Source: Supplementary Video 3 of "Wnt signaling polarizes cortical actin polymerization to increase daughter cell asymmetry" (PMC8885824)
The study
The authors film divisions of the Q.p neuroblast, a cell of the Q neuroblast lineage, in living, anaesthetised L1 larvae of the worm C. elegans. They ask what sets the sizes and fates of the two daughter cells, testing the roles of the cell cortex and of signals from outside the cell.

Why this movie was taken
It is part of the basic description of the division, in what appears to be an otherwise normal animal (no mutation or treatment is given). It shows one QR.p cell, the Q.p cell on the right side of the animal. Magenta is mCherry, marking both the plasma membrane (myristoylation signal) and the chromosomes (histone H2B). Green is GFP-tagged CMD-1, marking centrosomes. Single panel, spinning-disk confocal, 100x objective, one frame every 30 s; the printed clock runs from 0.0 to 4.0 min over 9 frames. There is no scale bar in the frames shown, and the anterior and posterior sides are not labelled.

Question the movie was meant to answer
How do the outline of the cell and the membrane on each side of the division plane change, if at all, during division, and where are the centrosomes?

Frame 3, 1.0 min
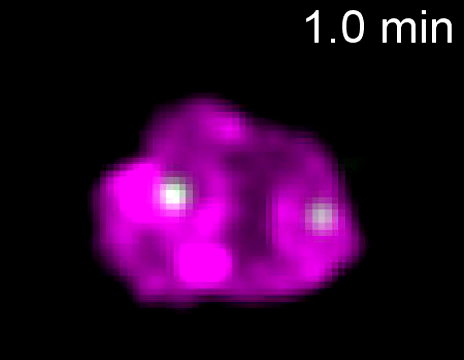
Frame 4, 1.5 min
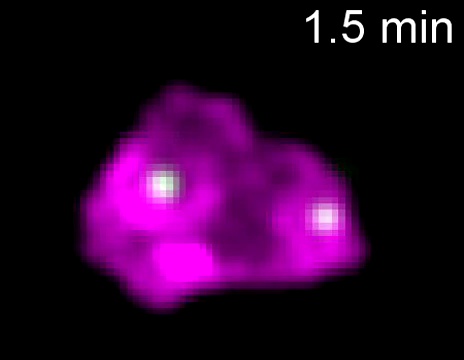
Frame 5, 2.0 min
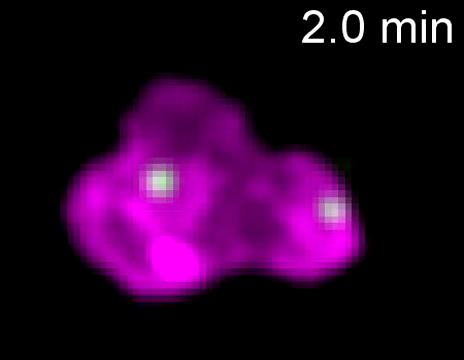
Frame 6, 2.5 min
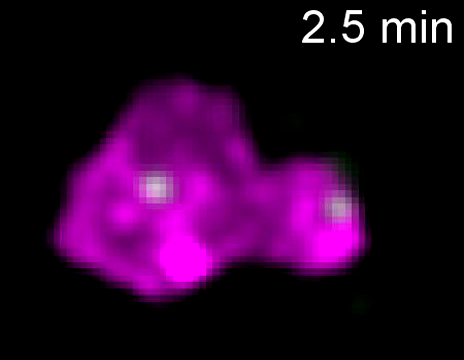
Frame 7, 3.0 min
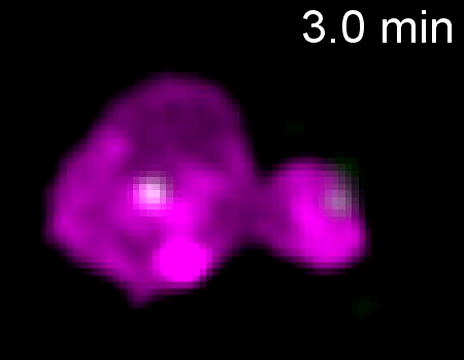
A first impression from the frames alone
Larger side first swells off-axis as a bleb-like flank bulge filled with dim cytoplasm. Seen: from 1.0 min the membrane bulges on one flank beside the furrow, grows through 2.0 and is a smooth dome by 3.0. Its interior has little mCherry signal, unlike the rest of the lobe. Inference: fluid cytoplasm may enter a locally weak cortex faster than internal membranes follow, as in a bleb, or actin assembly may push there. Simple polar relaxation along the spindle axis would predict swelling at the pole first. Less resistance from neighbouring tissue, or a tilted division axis, could also explain it.

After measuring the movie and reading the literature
Flank bulge is real but the pole grows too
In the one worm nerve-precursor cell filmed here, a dim, rounded bulge does form on one flank of the future larger daughter, but the end of that half moves outward during the same minutes, so the movie does not show that swelling starts off-axis or that the bulge is a bleb.

What could not be tested comes first. This is one cell in one plane at 30-s intervals, with no actin or myosin marker, so the cause of the bulge is untested.

The Q.p neuroblast divides into a large anterior and a small posterior daughter. The source paper reports that the anterior side keeps enlarging during cytokinesis and links this to branched actin on its cortex. The first reader saw the larger half swell first on one flank, not at its pole, as a dim bleb-like dome.

The bulge exists. From 1.0 min a rounded lobe rises beside the upper furrow notch, set off from the pole by a dent 11-14 px deep in frames 3 and 5; shallower dents were there earlier. From 1.5 min it is dim: 102-114 grey levels against 155-167 in the rest of the lobe, without bleaching. The chromosome-free midzone is equally dim, so cytoplasm without chromosomes or bright membranes is the simplest inference.

The claim about order and place is not confirmed. From 1.0 to 2.0 min the posterior edge is still while the pole edge moves 29 px and the top edge 17 px. Three measurements cut the other way. Upper sectors gained more area than the pole in frames 3-4, though they tie over 3-5; from the lobe centre, flank and pole advance equally; and relative to the anterior centrosome, which itself moves poleward in anaphase, the flank gains more than the pole over frames 2-7. Pole and flank therefore grow together, and which leads depends on the reference.

The spindle tilts toward the bulging side by up to 11.5 degrees and swings back. About that axis the bulging half of the lobe is the smaller half until about 3.0 min. Tilt does not explain the dent.

A discrete dim lobe is absent from 3 of 3 other wild-type QR.p movies and from the QL.p movie. A weaker upper shoulder is present in all measured frames of Video 1 and some of Videos 4 and 6, which argues against pure chance. In Videos 4 and 6 actin and ARX-2 are strongest at the pole, as the paper says. A bleb is unlikely, given slow growth without retraction, but not excluded.

Figure 1b already shows what appears to be this cell, with the raised flank and the polar shift in its outlines. Fly work describes related actin-dependent unequal expansion. What remains is an uneven shape in one cell: probably ordinary anterior expansion with local variation.

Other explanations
1. Local actin-driven protrusion, about 17%. For: the paper finds F-actin, Arp2/3, WAVE and WASP enriched on the anterior cortex; Video 4 has an F-actin patch on the upper flank at 30.0 min, in 1 cell at 1 time. Against: in Video 4 frames 22-25 rim signal is stronger at the pole (141-192) than at the upper flank (103-117), and in Video 6 frames 53-55 ARX-2 is 172-193 v 82-95. Untested in this cell.
2. Pressure-driven bleb, about 8%. For: smooth, dim, beside an ingressing furrow. Against: it grows over about 2 min and merges without retracting; the pole grows with it. Not excluded.
3. Out-of-plane material or cell rotation, about 10%. For: single plane; a dim anterior flap already lies beyond the bright arc in frame 1; small dents precede the bulge; section area rises about 7% from frame 1 to 7. Against: smooth growth over several frames.
4. Less resistance from neighbouring tissue, about 5%. No neighbours are labelled here. The fuller shoulder is on the same image side in Video 1 and some frames of Videos 4 and 6, but dorsal-ventral orientation is not given.
5. Bleaching, saturation or splice: excluded for the dome.

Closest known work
Nearest: PMC8885824 (source, opened): apparently the same cell and the same anterior growth, explained by anterior Arp2/3 actin. What is left beyond it: only that the growth was uneven from side to side in this cell, which its outlines show but its text does not discuss.
PMC9928585 (opened, passages): fly sensory organ precursors; polarized branched actin sets daughter size and local curvature; blebs late in mitosis, more and larger at the posterior pole. Differs in cell, and its blebs are polar.
PMC10331462 (opened, passages): fly neuroblasts; apical SCAR/Arp2/3 protrusions and rapid apical expansion at anaphase, reduced by Arp2/3 inhibition. No flank lobe in the passages read.
PMC5680339 (opened, passages): fly neuroblasts; myosin flows and spindle position govern unequal cortical expansion. Different mechanism.
PMC11125515 (opened, keyword passages only): Q.a and Q.p size asymmetry with NMY-2, TOE-2, PIG-1; no bleb passage returned.

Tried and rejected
Centrosome-aligned outlines alone: the centrosome moves toward the pole in anaphase, so the pole seems to retract; image-frame rays and sectors were added. Both results are reported because they disagree. Furrow search failed at main frame 4 (areas there discarded). Automatic splitting is unreliable at Video 4 frames 22 and 26 and Video 6 frame 52; shoulder values there were not used, and the Video 4 rim range, which includes frame 22, is only a rough guide. Myosin in Video 1 cannot test cortical weakness under this bulge because it is a different cell. Searches for polar-bleb cytokinesis papers did not return the classic work, so no claim rests on it.

